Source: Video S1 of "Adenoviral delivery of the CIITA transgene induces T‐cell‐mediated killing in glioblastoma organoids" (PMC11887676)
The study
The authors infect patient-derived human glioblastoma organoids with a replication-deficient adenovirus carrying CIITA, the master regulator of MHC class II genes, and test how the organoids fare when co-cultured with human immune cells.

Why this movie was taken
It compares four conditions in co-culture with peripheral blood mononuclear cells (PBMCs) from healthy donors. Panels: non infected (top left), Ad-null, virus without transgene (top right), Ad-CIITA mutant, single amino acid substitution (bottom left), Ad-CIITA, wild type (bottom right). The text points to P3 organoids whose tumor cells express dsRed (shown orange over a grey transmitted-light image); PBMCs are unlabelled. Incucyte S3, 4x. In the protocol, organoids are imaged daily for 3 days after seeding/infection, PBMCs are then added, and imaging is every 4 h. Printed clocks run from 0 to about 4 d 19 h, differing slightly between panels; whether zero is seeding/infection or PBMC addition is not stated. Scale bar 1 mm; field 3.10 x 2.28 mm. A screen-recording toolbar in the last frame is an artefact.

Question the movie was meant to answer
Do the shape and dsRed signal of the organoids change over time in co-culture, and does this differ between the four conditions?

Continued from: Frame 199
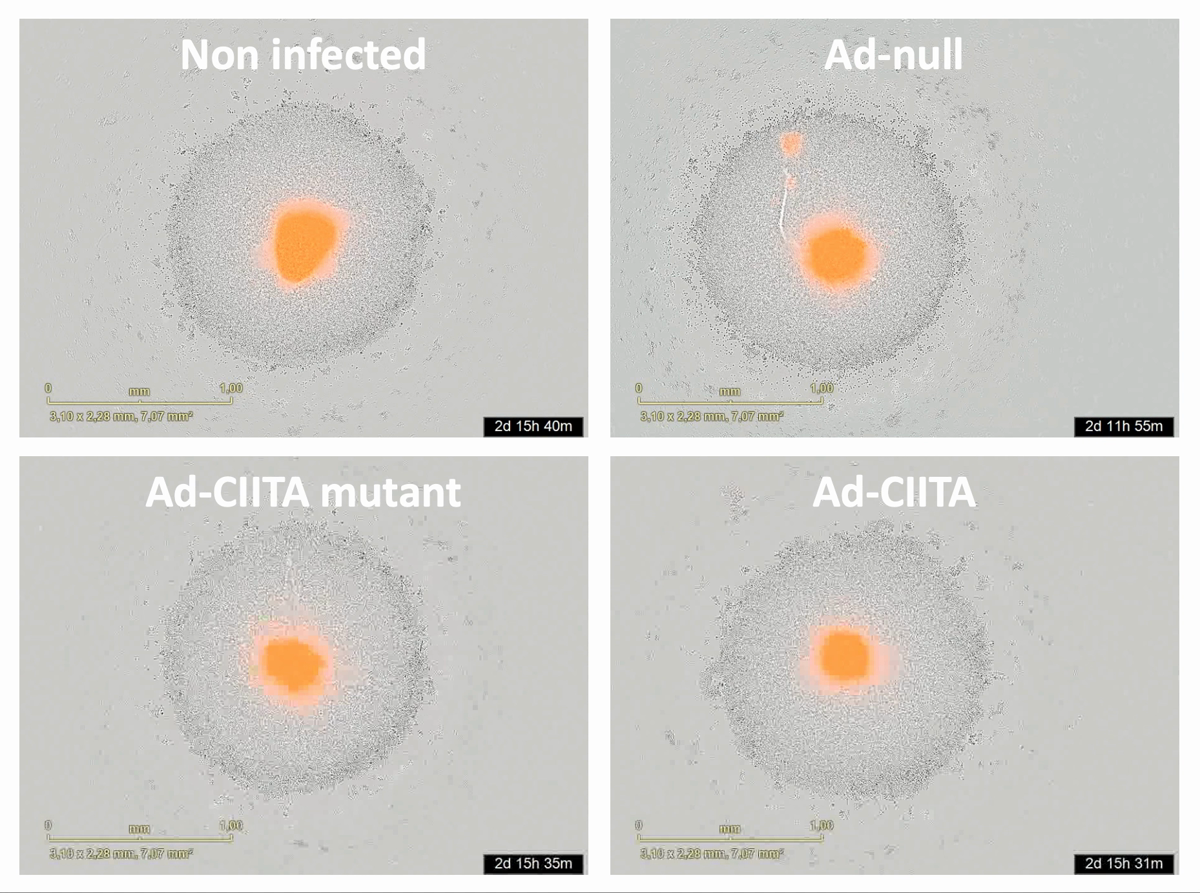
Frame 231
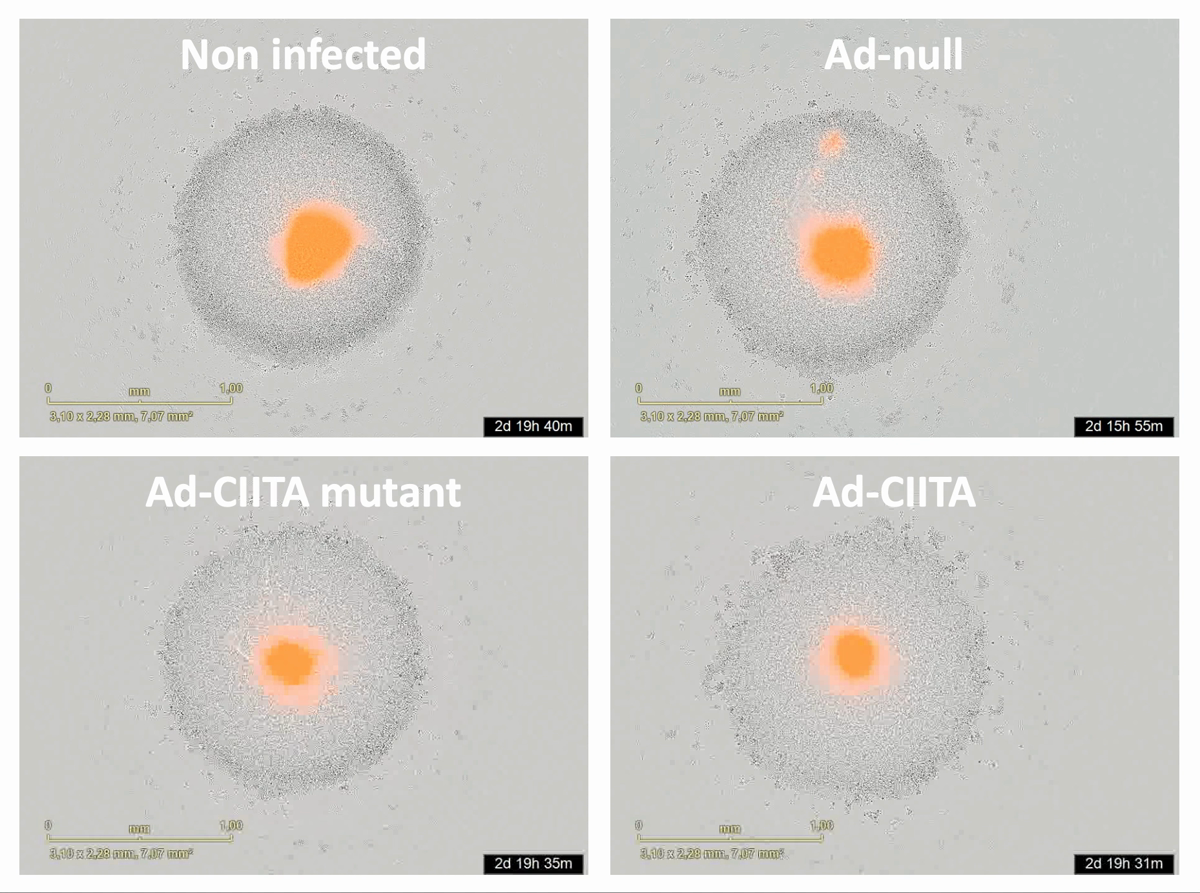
The tumor cells in the two wells given CIITA viruses now show a first, tentative divergence. At about 12 h of co-culture the dense dsRed core of the mutant organoid has narrowed from about 0.32 to 0.27 mm mean diameter, and that of Ad-CIITA from about 0.30 to 0.26 mm, roughly a quarter of each core's area. The outer edge of the weaker dsRed around them has not moved, so signal is falling at the core's margin rather than spreading outward. The non-infected core has only turned and shifted slightly, without shrinking. Surface tumor cells may be loosening or dying and losing dsRed as membranes fail, but PBMCs covering the organoid or a focus change could also dim the margin. Because the mutant changes too, this does not point to wild-type CIITA function.

PBMCs in the non-infected well have packed into a slightly smaller disc with a smooth, dense rim; those around Ad-CIITA keep a ragged, clumped edge. Clumping could reflect T-cell activation, but uneven settling is equally possible.

Ad-null, only now at 8 h, keeps its core size. Its satellite cluster has again shifted with the fibre, now largely obscured among the PBMCs.

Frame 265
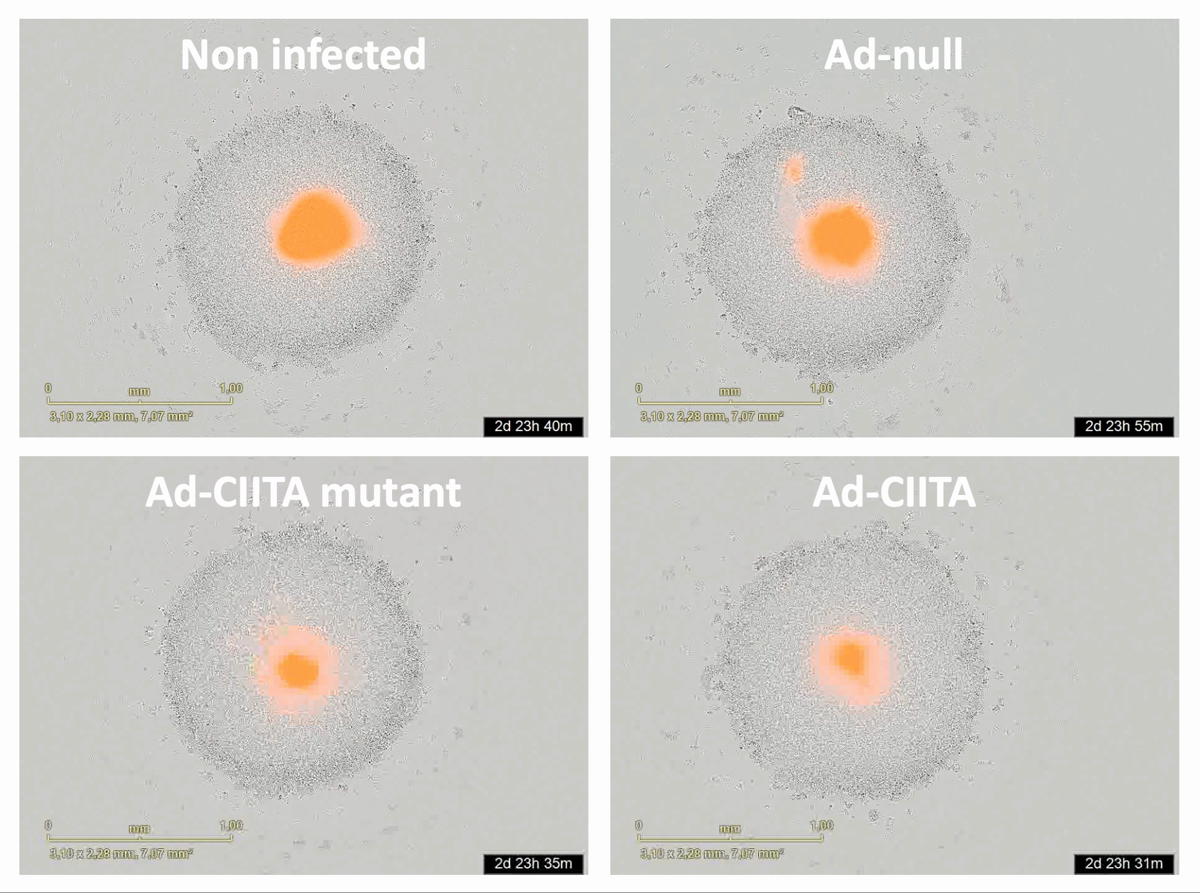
The tumor cells carrying either CIITA virus are now separating from both controls. All four wells have reached about 16 h of co-culture, and Ad-null, which passed through both 12 and 16 h here, keeps a dense core of about 0.35 mm; the non-infected core turns but stays near 0.4 mm. The mutant core, by contrast, narrows to about 0.22 mm. The Ad-CIITA core falls to about 0.2 mm, and the weaker signal left around it now lies mostly to one side, within an overall outline that has not grown.

This lopsided loss suggests that tumor cells are loosening or losing dsRed unevenly at the organoid surface, though PBMC cover or defocus could still contribute. Because Ad-null holds, adenovirus and PBMCs alone seem insufficient. The mutant's similar decline argues against a need for the substituted residue, and perhaps for a class II-independent effect, but one organoid per condition cannot settle this.

The non-infected PBMC disc has lost its smooth rim and become ragged too, weakening the earlier suggestion that ragged clumping marks T-cell activation.

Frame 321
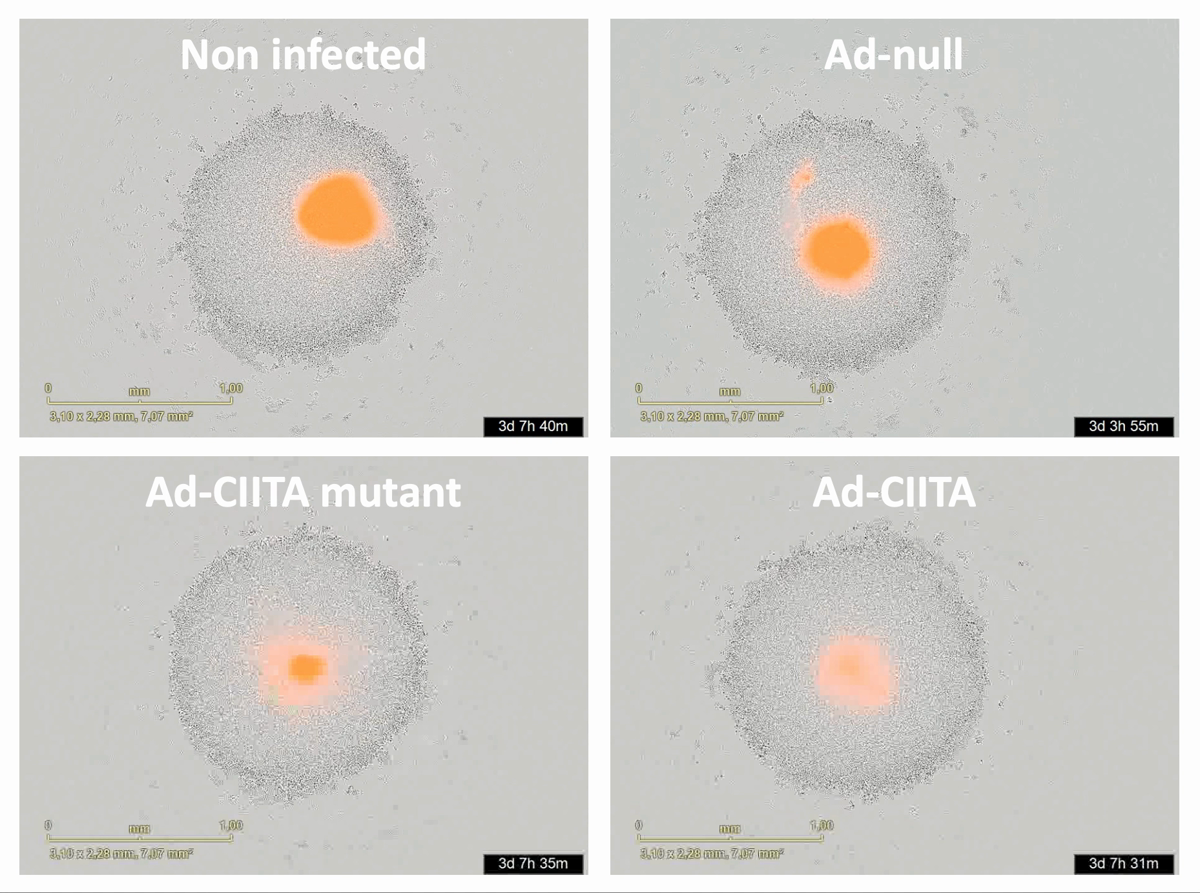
The wild-type Ad-CIITA organoid has now lost its dense dsRed core. At about 20 h of co-culture only a small remnant was left, and by 24 h the tumor cells give just a weak, uneven signal a little over 0.4 mm wide. That footprint has not widened while the core faded, which favours dsRed loss from dying, leaky cells over simple flattening or blur, though PBMC cover may still dim it. T-cell killing by perforin/granzyme or Fas is plausible but not seen here, and delayed toxicity of infection plus CIITA remains possible.

The mutant organoid keeps a core of just under 0.2 mm within a more ragged halo, so it erodes too, but now lags behind wild type.

The non-infected core stays above 0.4 mm while drifting toward the disc edge, and its dsRed area is now about a fifth larger than at 4 h of co-culture, by growth or by rolling to show a broader face. Ad-null, only at 20 h, stays near 0.35 mm with a slightly thinner halo, so halos can reverse without tumor loss. Its satellite cluster has been drawn out along the fibre toward the main mass but remains in one piece.

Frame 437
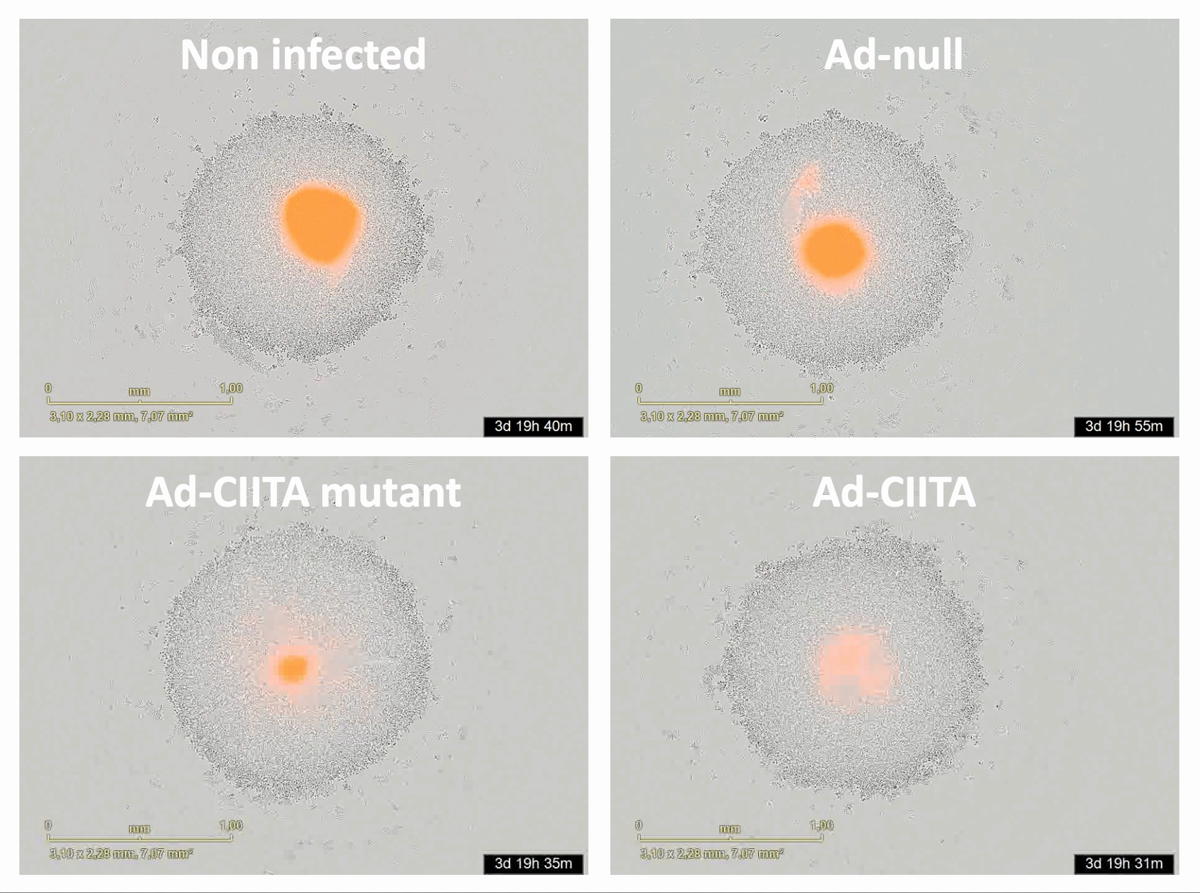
The wild-type Ad-CIITA tumor remnant is now becoming patchy: by about 36 h of co-culture its weak dsRed has split into lobes with gaps at roughly a third of the lobes' signal, still within a footprint a little over 0.4 mm. Blur would smooth the signal, so gaps opening in place favour groups of tumor cells dying and leaking dsRed at different times. Patchy PBMC cover could contribute, and the remaining signal may be survivors or debris.

The mutant core shrinks slightly, to about 0.17 mm, and its bright halo thins, mostly by 28 h. From about 32 h, very faint dsRed reaches farther out among its PBMCs, to about 0.9 mm across, which the wild-type remnant does not show; tumor cells or fragments are probably coming loose and dispersing. Core erosion has slowed, so the lag behind wild type widens; the substitution may weaken CIITA's effect rather than abolish it.

The Ad-null core stays near 0.35 mm and its satellite persists. The non-infected core is slightly above 0.4 mm and its dsRed area is still creeping up, now about a third above its value at 4 h. This organoid turns and drifts back inward, trailing a faint dsRed-positive tail, perhaps loosened cells.

The PBMC discs change by only a few percent, so immune cell expansion is not visible.

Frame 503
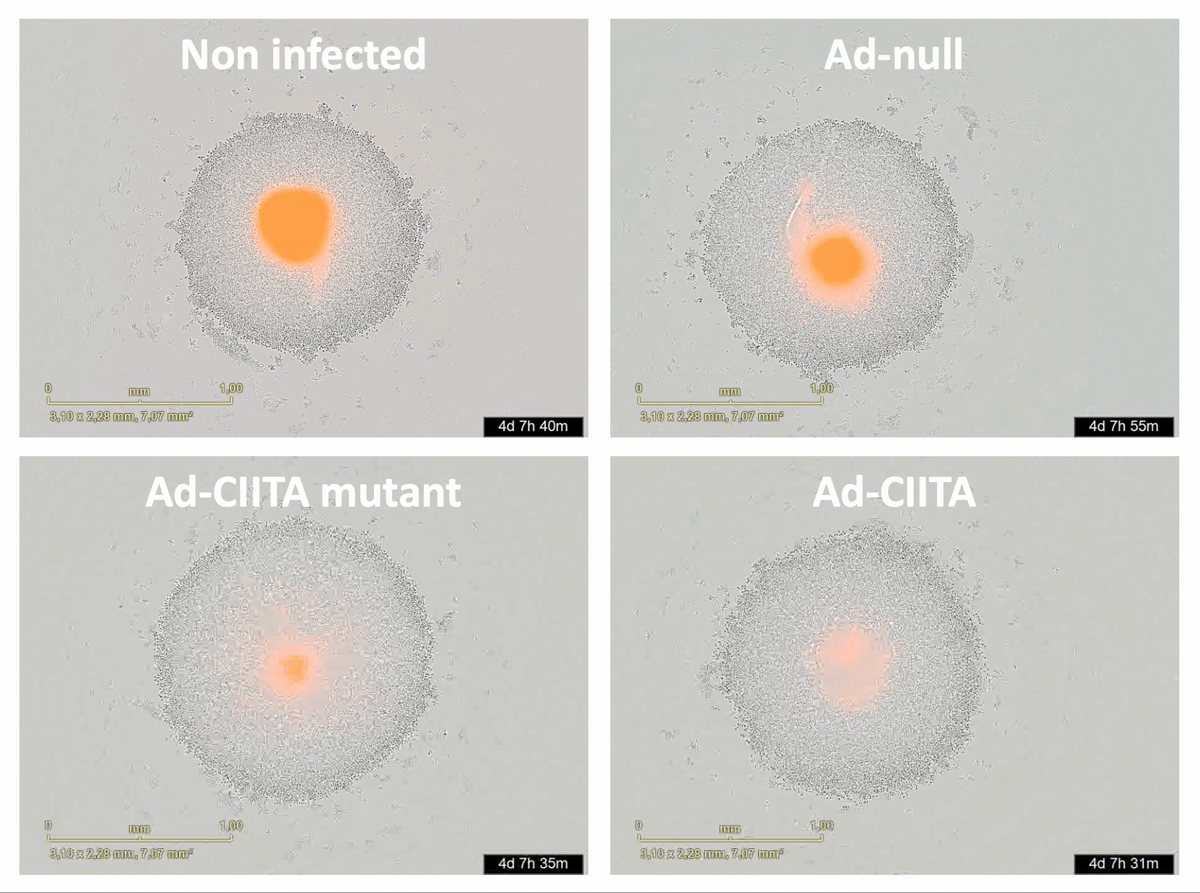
The mutant organoid's tumor cells are now losing their last dense core. It held to about 40 h of co-culture, then dimmed and shrank, and at 48 h is a weak spot under 0.15 mm across amid faint dsRed scattered over about 0.9 mm. Its decline thus resembles that of wild type a little over a day later, so the substitution probably weakens or delays CIITA's effect; a larger starting organoid could also add delay. The PBMC disc around it has begun to widen, from about 1.47 mm at 24 h to 1.57 mm, while both control discs have barely changed. That could mean dividing or enlarging activated immune cells, or tumor debris mixing in.

In the wild-type Ad-CIITA well, the tumor remnant fades further within the same footprint of a little over 0.4 mm. Its gaps have partly refilled with weak signal, so the earlier gaps were at least partly patchy PBMC cover or shifting fragments, not only local death.

The non-infected core stays slightly above 0.4 mm while drifting, its tail persisting. Ad-null narrows to about 0.31 mm, mostly by 44 h, as its halo widens and the fibre sharpens in the same step. A focus change is therefore likely, though slight surface loosening remains possible.

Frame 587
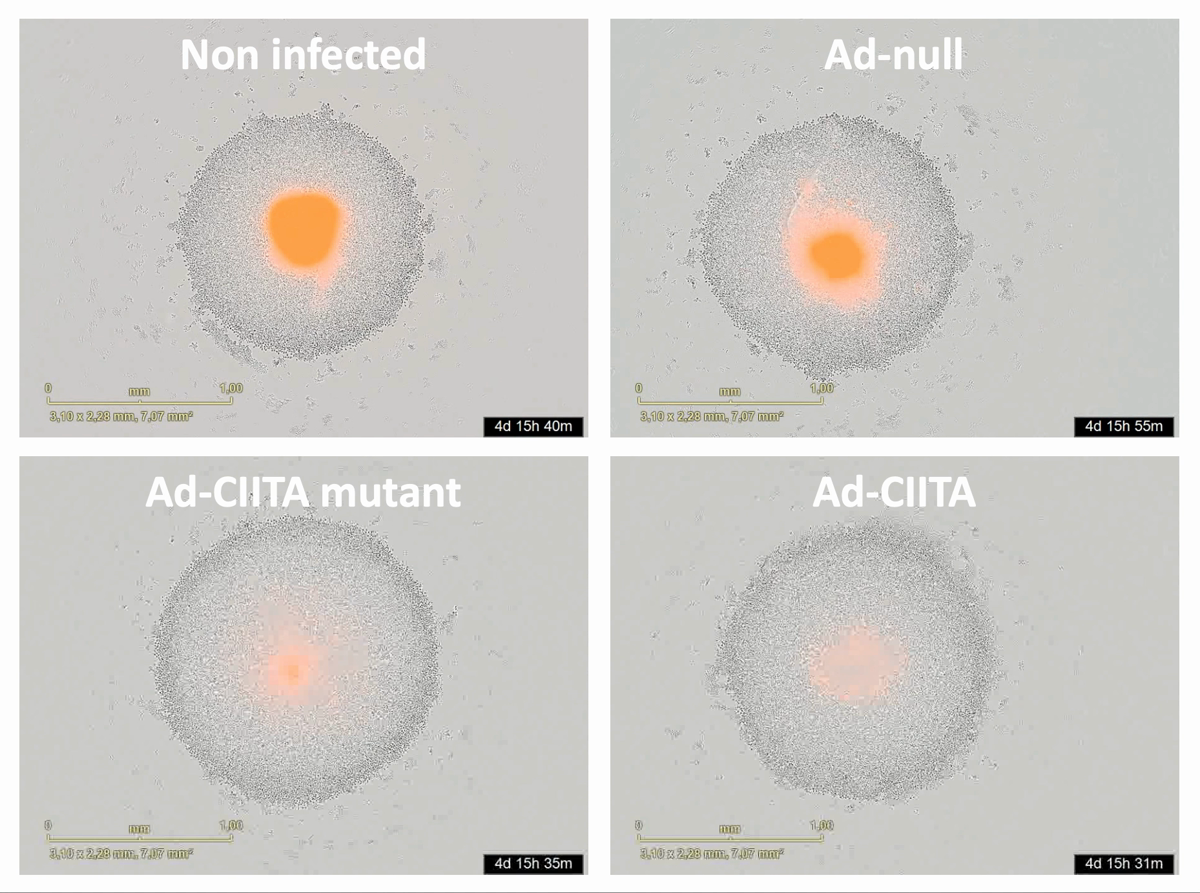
The mutant organoid's tumor cells have now all but lost their dense core: it dimmed by about 52 h of co-culture, and at 56 h is a faint point under 0.1 mm across in diffuse dsRed. Both CIITA organoids thus lose their dense core, the mutant later and with more diffuse signal left, consistent with the substitution delaying or weakening the effect rather than abolishing it. The PBMC disc around the mutant keeps widening, to about 1.62 mm, and that around Ad-CIITA now shows a slighter increase.

The wild-type remnant has lost its brighter lobe and is now a faint, grainy patch about 0.6 mm wide but only 0.5 mm in the other direction. It has changed shape without gaining area, so tumor cells or fragments that have lost cohesion are probably being rearranged among the PBMCs more than dispersing; killing itself is not resolved.

The non-infected core, slightly above 0.4 mm, drifts slightly with its tail. The Ad-null core holds near 0.31 mm, but its halo widens further while the fibre now blurs. Focus alone therefore explains that halo less simply than I suggested; modest surface loosening is possible, but its dsRed is not declining overall, unlike in the CIITA wells.

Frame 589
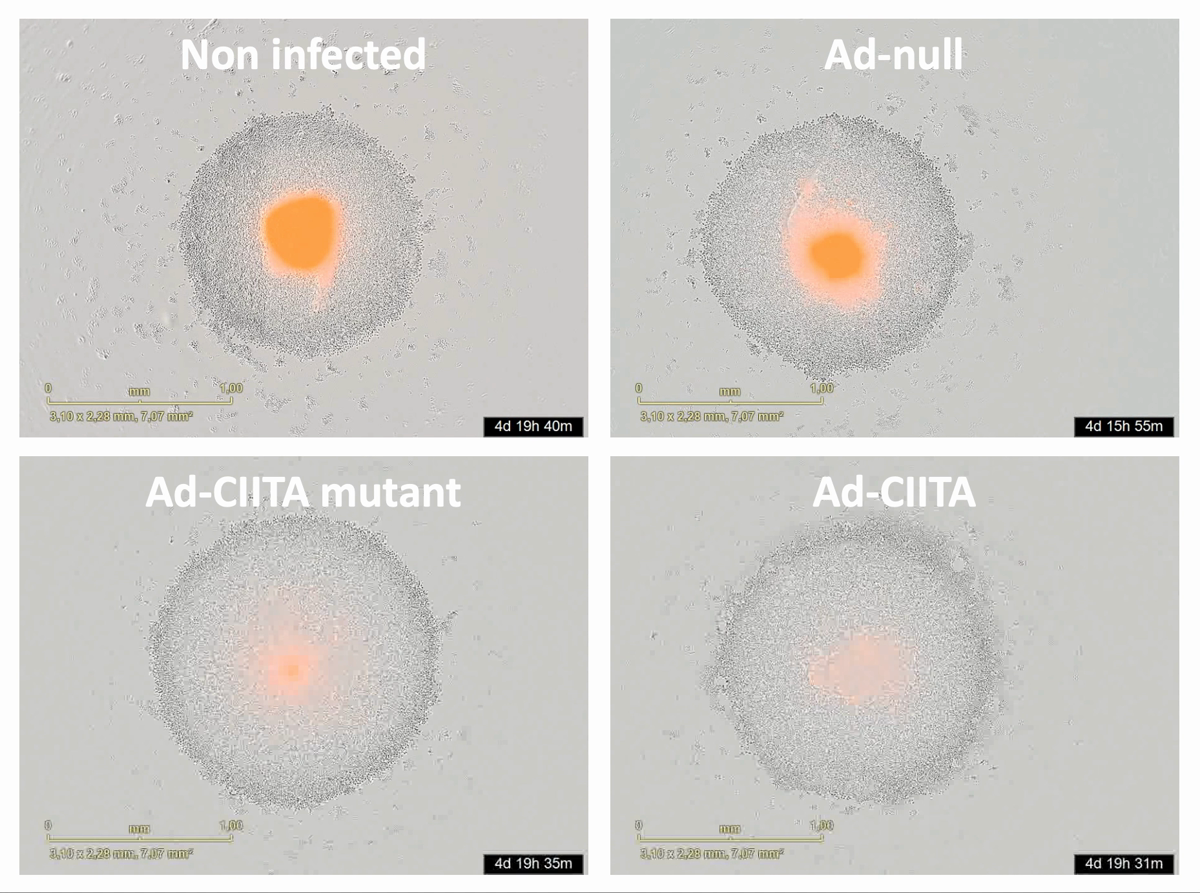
The divergence between tumors is holding, and the fast phase of loss in the CIITA wells is over. At about 60 h of co-culture, the wild-type Ad-CIITA patch is as weak as before, but it has stretched to between 0.6 and 0.7 mm at its faintest and is more ragged and tapered, with small dsRed-positive points at its edge. Its PBMC disc widens in the same step, from about 1.56 to 1.63 mm, so a few surviving cells or dsRed-holding fragments are probably being carried outward among the PBMCs; its rim is also softer, so focus may add to this. The mutant organoid keeps only a slightly dimmer central point in diffuse signal, so it approaches a similar end state later.

The non-infected tumor cells remain a dense mass slightly above 0.4 mm that has only turned slightly. Its tail looks narrower and sharper and is still attached, although the debris around it has sharpened too, so part of this is focus; a cohesive strand fits better than the loosened cells I suggested. PBMCs alone have not dismantled this organoid.

Ad-null still shows 56 h, so its unchanged core adds no evidence. Selective tumor loss with both CIITA viruses fits immune killing, but without infected organoids lacking PBMCs, direct toxicity is not excluded.

